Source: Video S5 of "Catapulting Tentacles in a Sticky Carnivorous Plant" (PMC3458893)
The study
The authors grow this small annual sundew in a greenhouse. Its leaves carry sticky glue-tentacles towards the centre and non-sticky, touch-sensitive snap-tentacles at the margin. They film the tentacles with high-speed cameras and examine their anatomy with light and scanning electron microscopy.

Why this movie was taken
It is a close view of the hinge-zone of one snap-tentacle, the region next to the broadened tentacle base. The tentacle head was touched by hand with a fine nylon thread. Untreated plant tissue, no stain or fluorescent marker described; greyscale transmitted-light image through a light microscope, single panel. Recorded at 2000 frames per second (0.5 ms between recorded frames) and played at 25 frames per second. No clock or scale bar is visible in the frames supplied; the paper gives the smallest dimension of the hinge-zone as about 100 µm. It is not stated whether this tentacle was still attached to the leaf, or when the touch occurred relative to the first frame.

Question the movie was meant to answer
How, if at all, does the shape of the hinge-zone change over time after the head is touched, and what does this suggest about the mechanism of movement?

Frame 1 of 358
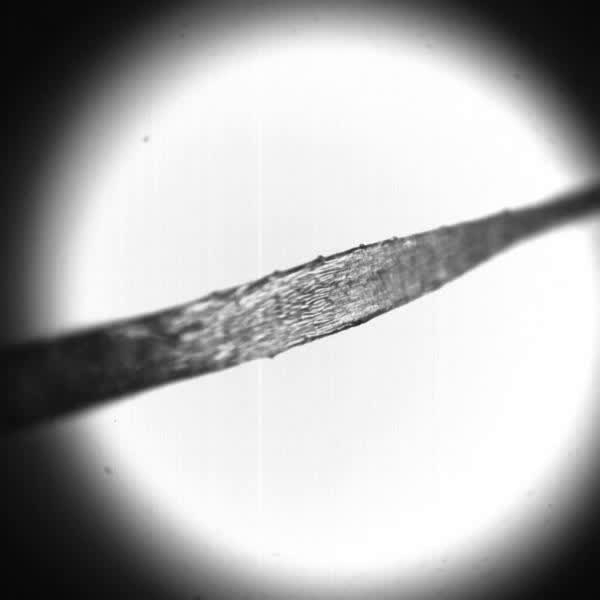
The snap-tentacle is at rest or only just triggered: its stalk runs nearly straight through the hinge-zone, with no kink or fold in its outline. This is one marginal tentacle of a sundew leaf. Its touch-sensitive head lies out of view, probably beyond the narrowing end, and the broad, darker end is probably the tentacle base. Between them, the tissue in focus shows long, narrow cells aligned with the stalk, their walls making the fine lengthwise striping, and small bumps along the margins that may be surface glands or protruding epidermal cells. Both ends blur, so the stalk probably leaves the focal plane.

In the living trap, touching the head makes the stalk bend at the hinge and throw prey toward the sticky glue-tentacles. In other sundews, touch evokes action potentials that travel down the stalk. How that signal becomes motion here is the open question. The hinge cells might shift water quickly, shrinking one face while the other stretches, or they might release stored elastic strain, as in a buckling instability. Smooth, distributed curving would fit the first, although it would not prove it; an abrupt, localised fold would favour the second. This single frame cannot show whether the touch has already happened.

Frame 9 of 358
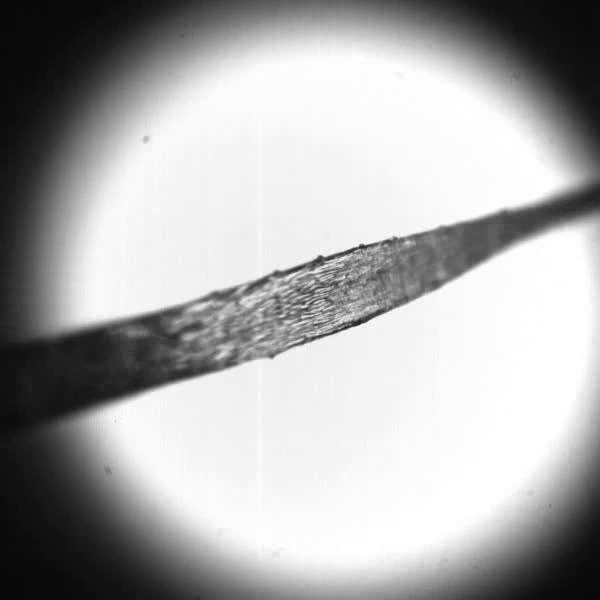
The hinge-zone almost holds its resting shape through this interval, about 4 ms if each movie frame is one recorded frame, but the slender stalk beyond it may already be starting to move. The mid-stalk outline, the marginal bumps and the lengthwise cell walls keep their places, and the walls neither crowd together nor spread on either face. Just past the taper, one edge of the stalk creeps inward by roughly 2% of its local width, while the mid-stalk edge stays still. The hinge cells in focus therefore show no measurable shortening or stretching.

So small a creep could be the slow beginning of active bending, or the thread gently displacing the head; it does not time the touch. An electrical signal may already be acting on the hinge cells, and small changes in turgor or wall tension would be invisible here. The mid-stalk gives a stable reference, so the whole tentacle is not drifting and later displacement of the bumps or walls can be read as real hinge movement.

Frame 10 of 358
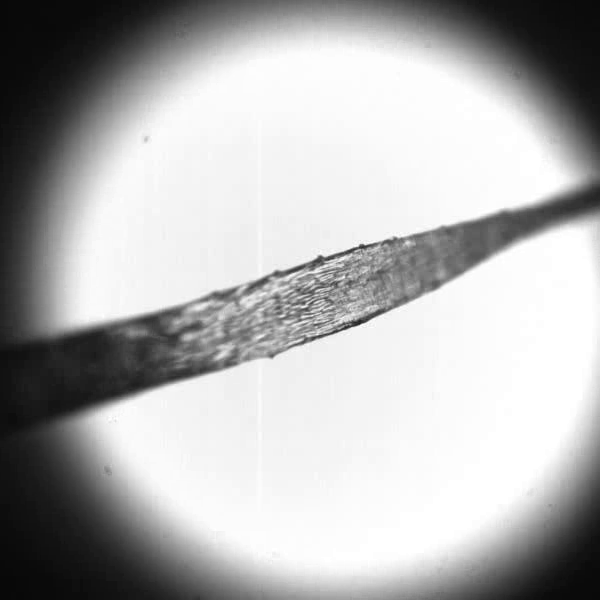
The hinge-zone is still holding its resting shape: over this single step, about 0.5 ms if movie frames match recorded frames, the stalk keeps its course and the marginal bumps keep their spacing. The cell walls look slightly crisper, but they have not shifted along with the outline, so this is better read as a change in image encoding than as swelling, water loss or wall strain in the hinge cells.

One unchanged step adds little about mechanism. Half a millisecond is very short beside plant action potentials, which in other species generally last from a good fraction of a second to many seconds, so a signal could be present without producing visible movement in this interval. The hinge cells may equally be untriggered.

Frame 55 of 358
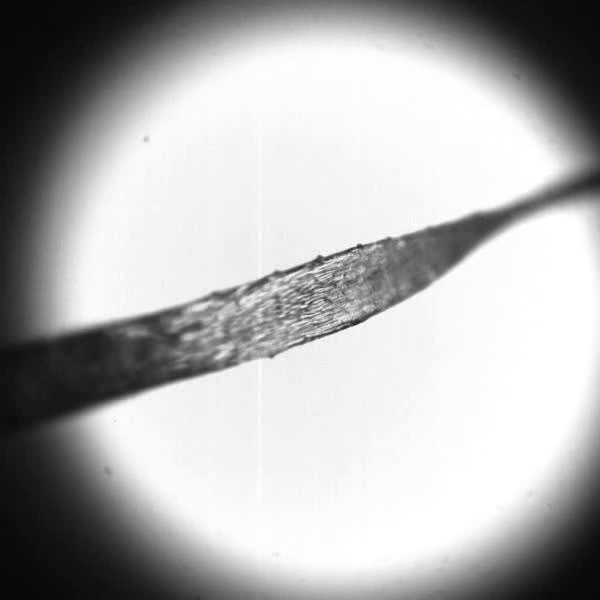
The hinge has started to bend, carrying the head side of the stalk out of the focal plane and also sideways. The movement begins very slowly and is plain within about the first 10 ms of this 22 ms interval, if each movie frame is one recorded frame. The marginal bumps on the narrowing side draw back toward the base, most at the far end and hardly at all mid-stalk, while the taper steepens and darkens and the slender stalk beyond it shifts toward one margin. The base side stays put, so this is not whole-tentacle drift, and it supports the reading of the broad end as the base.

The two outermost focused bumps end up about 7% closer together, against about 1% mid-stalk. Tilt alone could shorten their spacing in the image, or the hinge cells there may be starting to compress. The slender part also looks thinner, which the retreating taper and tilt can explain without tissue shrinkage.

The change builds gradually and grows faster late in the interval, without a sharp fold. That fits bending from unequal strain on the two faces, perhaps through water shifts, but stored elastic energy could also be starting to release. The thread pushing the head remains another possible cause.

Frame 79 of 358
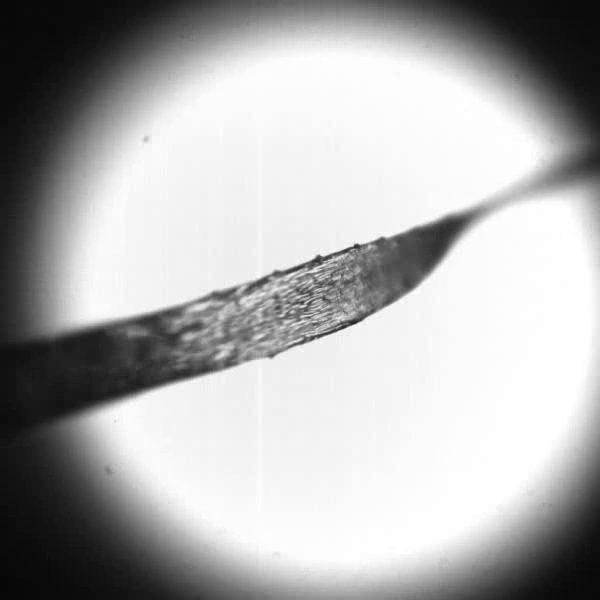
The hinge keeps bending, and the head side of the stalk tips further out of the focal plane. Over about 12 ms, if each movie frame is one recorded frame, the shoulder draws back toward the base and steepens. The slender part beyond it blurs and pales, while the taper darkens, as expected if light now crosses more steeply tilted tissue. The outermost marginal bumps also shift slightly baseward, and the clearly focused cell walls end closer to the base. The mid-stalk bumps and the base scarcely move, so curvature is concentrated toward the head end of the visible tissue.

The change progresses smoothly, with no jump or sharp crease. That suits a growing length difference between the two faces, probably through rapid water exchange over short distances between cells, perhaps helped by wall tension already stored. A gradual start does not exclude a later elastic snap, and with the head out of view, the thread's push cannot be separated from active bending.

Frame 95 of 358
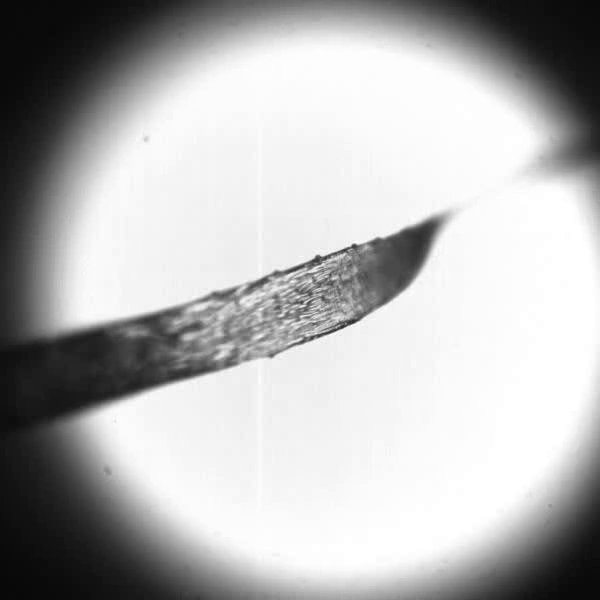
The hinge continues to curve and carries the head side of the stalk steeply along the viewing direction. Over about 8 ms, if movie frames match recorded frames, the slender part beyond the shoulder fades almost completely. It is not breaking or shrinking: defocus spreads its shadow, while its far end still darkens the field edge. That far end keeps sweeping sideways toward one margin, as it has since bending began, so the stalk is tilting or twisting slightly out of a straight fold. The shoulder keeps drawing baseward and becomes blunter and steeper. The outermost bumps follow and crowd together, now about a fifth closer than at rest, whereas the mid-stalk bumps have closed up only about 5% and the base holds still.

The advance is steady, with no jump or crease, so the hinge cells show no visible buckling. Motion has now lasted more than 30 ms. Water moving over cell-sized distances in tissue perhaps 100 µm thick could plausibly drive this, though gradual release of wall tension would look similar.

The late speeding-up and head-end concentration noted earlier may be partly geometric, since foreshortening barely registers at small tilts.

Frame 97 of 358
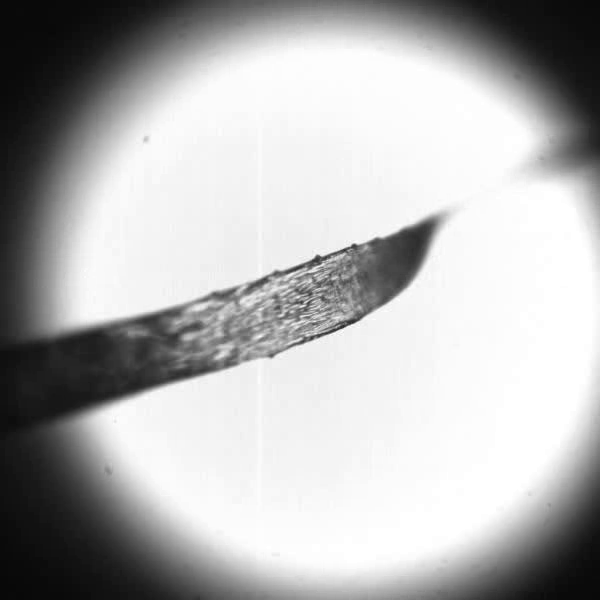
The hinge is still bending and turns the head side of the stalk slightly more along the viewing direction. In about 1 ms, if each movie frame is one recorded frame, the shoulder draws back a little toward the base at both steps, its curved edge steepens, and the slender part just beyond it fades further. The outermost marginal bumps barely shift, and the mid-stalk bumps and base stay in place.

The advance is small but goes the same way each time, so it is real motion. Bending is therefore proceeding in small increments, with no jump or crease even at this resolution. That weakens the case for a snap within this interval, since a freed elastic instability in so small a structure could plausibly move much further in a millisecond. Unequal swelling and shrinking of the two faces fits better, but slow release of stored wall tension, or continued pushing by the thread, would look alike.

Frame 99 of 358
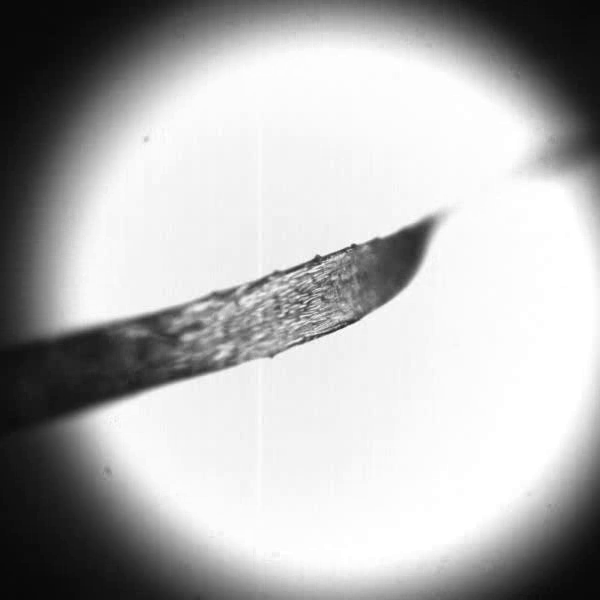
The hinge has bent only slightly further, continuing to turn the head side of the stalk along the line of view. Over about 1 ms, if movie frames match recorded frames, the curved shoulder draws back marginally toward the base, while the in-focus cell walls, the mid-stalk bumps and the base move too little to see. One millisecond is simply short: compared with rest, the focused tissue next to the shoulder has already closed up lengthwise by roughly 6 to 8%, and the outermost bumps by about a quarter. Part of that is tilt, but the hinge cells there may also be compressed.

The slender part no longer visibly joins the shoulder to the shadow at the field edge, but the stalk has not broken. Its faint shadow was slightly stronger at the intermediate step before vanishing, so near-saturated brightness or image encoding affects it. The fading noted earlier is thus a poor measure of bending speed; the shoulder is a better one, and it shows no jump. Gradual bending continues, consistent with unequal water shifts between the two faces, but slow release of wall strain remains possible.

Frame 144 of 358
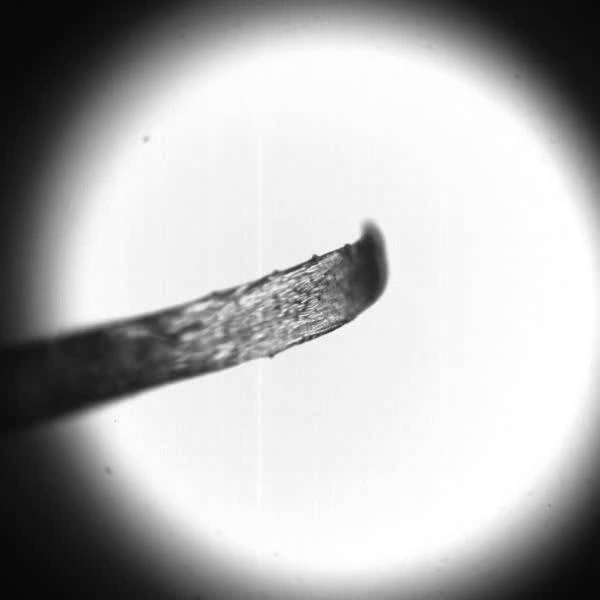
The hinge has bent much further, apparently turning the head-side stalk nearly end-on to the view. Over about 22 ms, if each movie frame is one recorded frame, the shoulder swings from oblique to almost square across the stalk, then curls into a blurred hook past one margin. The head or distal stalk probably casts the shadow at the field edge; it continues its sideways shift along the edge, fades and is gone before the interval ends, as expected if this part is swinging far out of focus.

The shoulder's far tip retreats more slowly late on, but this need not mean that the hinge is braking: near end-on, further bending barely changes the silhouette. The hook fits the sideways tilt or twist that the stalk has shown from the start.

The base holds, but the hinge tissue beside the fold is closing up lengthwise. The mid-stalk bumps are now about 15% closer together than at rest, from about 6% at the start of the interval, and the outermost ones nearly half. The stalk does not narrow there. Tilt must contribute, yet the walls stay readable, so their cells are probably being compressed as well. The bend is thus reaching tissue nearer the base. It curves tightly but progressively, without a visible jump, still favouring rapid water shifts between the two faces over a single snap, though gradual elastic release would also fit.

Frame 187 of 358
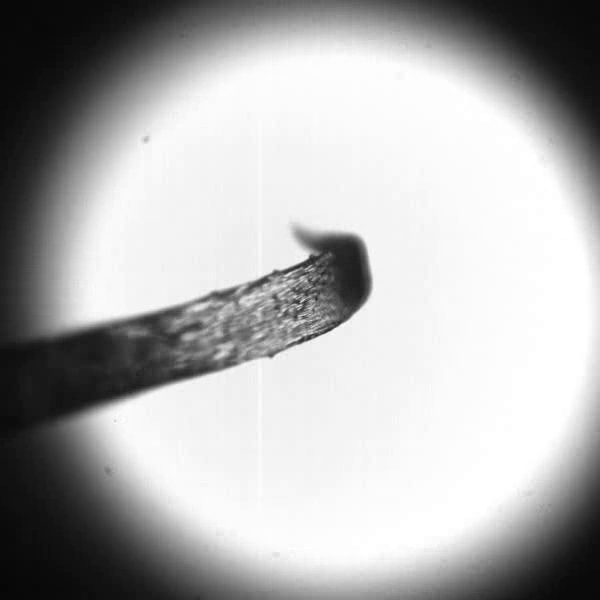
The hinge has bent past a right angle and is now folding the head-side stalk back over the tentacle. The blurred hook lengthens into a slender, tapering arm beyond one margin, with its tip turning toward the base. Its emergence past one margin fits the sideways tilt or twist seen earlier. In the living trap, a fold like this would carry the head inward.

The visible arm extends at a nearly constant pace for about 21 ms, if each movie frame is one recorded frame, advancing roughly 4% of the stalk's width each millisecond, so the hinge shows no snap. The outer edge keeps retreating baseward and the fold covers the outermost tissue. The base holds, but the focused hinge tissue beside the fold keeps closing up, to about 20% shorter than at rest, and its long straight wall lines are becoming shorter and more irregular. The cells facing the fold may be wrinkling under compression, although tilt and slight defocus also change their look.

Such sustained bending fits one face losing water and shortening while the other lengthens, though slow strain release could also act. It makes a thread push alone less likely. The fold itself is too dark to show its inner cells.

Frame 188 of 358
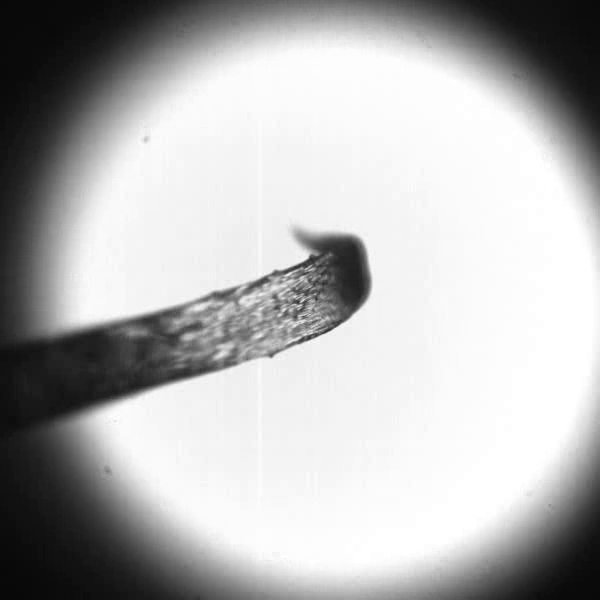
The hinge holds its fold through this single step, about 0.5 ms if each movie frame is one recorded frame. The tip of the folded-back arm stays in place, the outer edge of the bend moves by no more than the flicker between neighbouring frames, and the bumps and cell walls on the base side do not shift.

This does not show that bending has stopped. At the pace of the preceding interval, one step would advance the arm so little that its blurred tip could hide the movement. It does show that no elastic jump falls within this step, even with the hinge already strongly bent. The hinge cells could still be exchanging water or slowly releasing wall strain between the two faces, or they could be nearing the end of their stroke; only a longer interval can separate these.

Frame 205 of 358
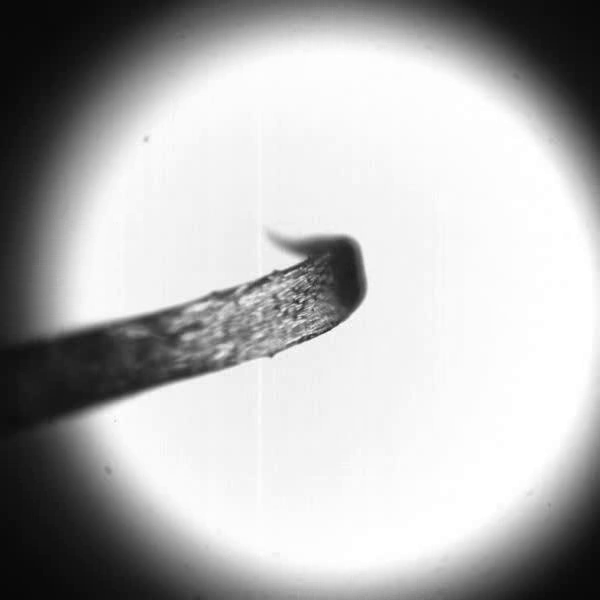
The hinge is still bending, so the stillness in the last note was only too short a step to show motion, not the end of the stroke. Over about 8.5 ms, if each movie frame is one recorded frame, the folded-back arm lengthens toward the base at nearly its previous pace, with no jump or recoil. The outer edge of the bend draws baseward far less than the arm tip advances. The base holds, but the focused hinge tissue next to the fold closes up a little more, to about 22% shorter than at rest, and tissue nearer the base has closed up about 12%. The hinge is therefore not only tightening in one fixed zone; bending, compression or both are also reaching slowly toward the base.

Visible motion has now lasted more than 90 ms. A theoretical estimate for water crossing this hinge is about 16 ms, against about 75 ms usually taken by this species' snap [PMC8150269], so water exchange is easily fast enough. Water leaving cells on the inner face, perhaps entering the outer ones, remains a plausible driver. Gradual release of wall strain could contribute, and the dark fold may still hide local buckling.

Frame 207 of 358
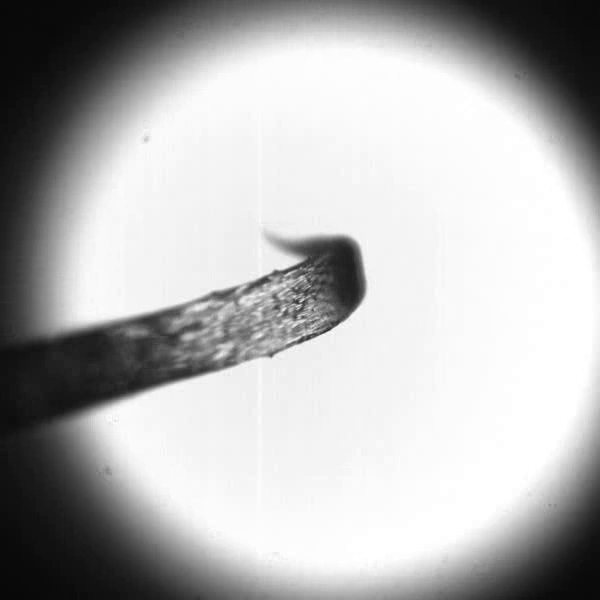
The hinge is probably still tightening, but over about 1 ms, if each movie frame is one recorded frame, its movement is close to the limit of what can be seen. The tip of the folded-back arm ends very slightly further toward the base. It seems to advance in the first step and hardly at all, or slightly back, in the second, but the blurred tip darkens briefly in the middle frame and lies near a fixed bright line in the image, so this is not evidence of stepwise movement, recoil or braking. The outer edge of the bend, the marginal bumps and the in-focus cell walls hold their places over so short a time.

The direction matches the preceding interval, and there is no jump even with the hinge strongly folded. The cells of the broad base act as a fixed support. The hinge tissue between base and fold is not rigid, because it has already closed up lengthwise since rest. Continued water loss from the inner face is a plausible cause, but gradual release of wall strain would look the same over so short a time.

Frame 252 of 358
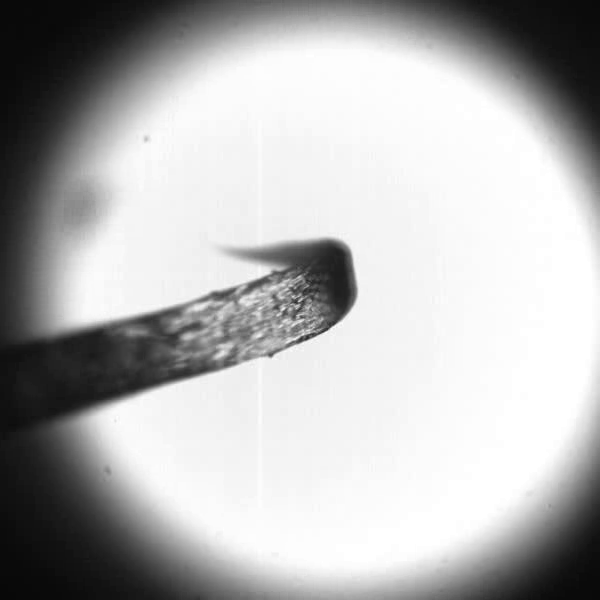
The hinge keeps folding and has now brought what is probably the tentacle head back into view on the base side. About 17 ms into this 22 ms interval, if each movie frame is one recorded frame, a rounded, blurred shadow appears beyond the tip of the folded-back arm, then darkens and moves away from the bend, as expected of a head swinging over the tentacle and losing some defocus; the nylon thread is a less likely source. In the living trap, this stroke would carry prey inward.

The arm lengthens baseward and its curled tip flattens. Its pace is lower than before, by something like a quarter, and the outer bend also retreats more slowly, but both are seen in projection, so the hinge need not be braking. The base holds still. Between base and fold, the focused hinge tissue closes up further, to roughly a quarter shorter than at rest, and its wall lines now look short, wavy and partly banded. Wrinkling of compressed walls is a likely reading, with tilt contributing.

Visible bending has lasted more than 110 ms without a jump or recoil. That favours sustained shortening of the inner face, probably through water loss, over one elastic snap; gradual strain release, or local buckling of cell walls as they are compressed, remains possible.

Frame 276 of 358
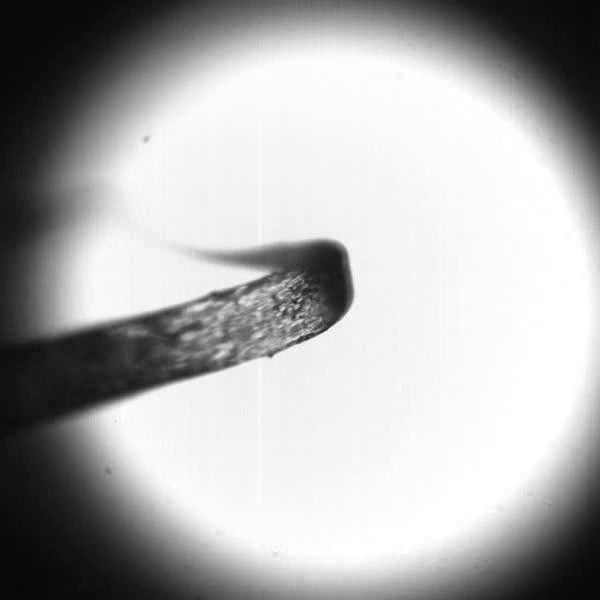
The hinge is still folding, and the head-side stalk now sweeps further back over the base. Over about 12 ms, if each movie frame is one recorded frame, the arm lengthens baseward. The rounded shadow has moved further from the bend and stretched into the field edge, which strengthens its reading as the head or distal stalk rather than the thread. A faint edge nearly joining it to the arm appears only in the last frame, so it is weak evidence.

There is no further slowing of the arm. Its apparent jump in the last step is mostly a gain in visibility, so it is not a snap. The outer bend retreats only slightly and the base holds, so a small change at the hinge is probably amplified by the long stalk. The focused hinge tissue beside the fold closes up a little more, to nearly 30% shorter than at rest.

Sustained water loss from the inner face, with stretching of the outer one, remains a good candidate. Gradual wall-strain release could contribute, and buckling within the dark fold would be hidden.

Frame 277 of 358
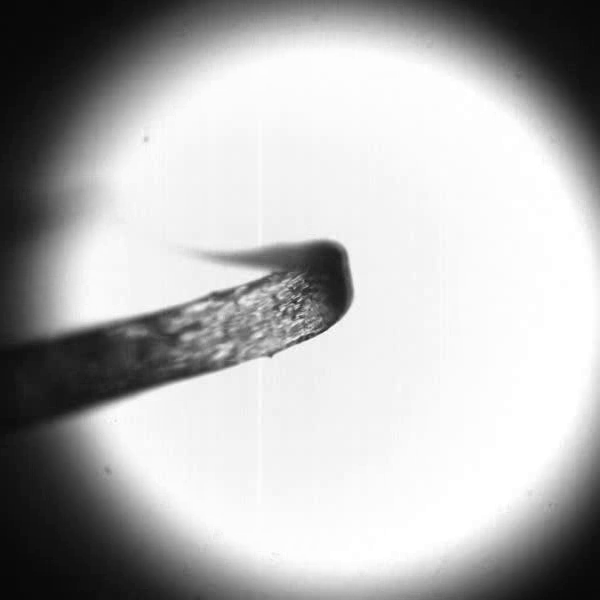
The hinge holds its fold through this single step, about 0.5 ms if each movie frame is one recorded frame. The outer edge of the bend, the thicker part of the folded-back arm, the marginal bumps and the in-focus cell walls all keep their places, so the hinge cells show no measurable further shortening or stretching, and no jump or recoil.

The faint edge that nearly joined the arm to the distant shadow has disappeared again, and the arm's thin end looks slightly paler. The stalk has not broken or swung back; such faint, defocused detail near saturation comes and goes with image encoding. The shadow is still probably the head or distal stalk, mainly because of its earlier steady movement.

Half a millisecond is too short to tell continuing water exchange or slow wall-strain release from the end of the stroke.

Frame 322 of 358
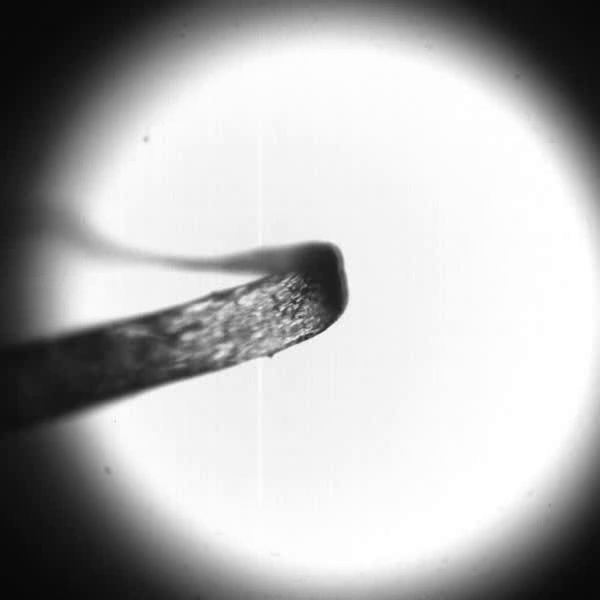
The hinge is still folding, and it is bringing the head-side stalk back into better view as a continuous arm over the base. Over about 22 ms, if each movie frame is one recorded frame, the arm gains contrast, broadens and joins the distant shadow about halfway through. Its distal part then sweeps toward the base side, by roughly a third to a half of the stalk's width. The join builds up and persists, so what now lies at the field edge is very probably distal stalk, with the head probably already beyond it.

The outer bend creeps only slightly baseward, more slowly than before, and the base holds. The focused hinge tissue right beside the fold still closes up, to about a third shorter than at rest, without narrowing. The arm's curve away from the base may be natural shape, perspective or lag behind the hinge.

Visible bending has now lasted about 150 ms, with no jump, recoil or clear stop. Continued shortening of the inner face, probably through water loss, remains a good explanation, with wall-strain release possibly helping. The walls still in view look crumpled, as compression would make them, but cells within the dark fold are hidden.

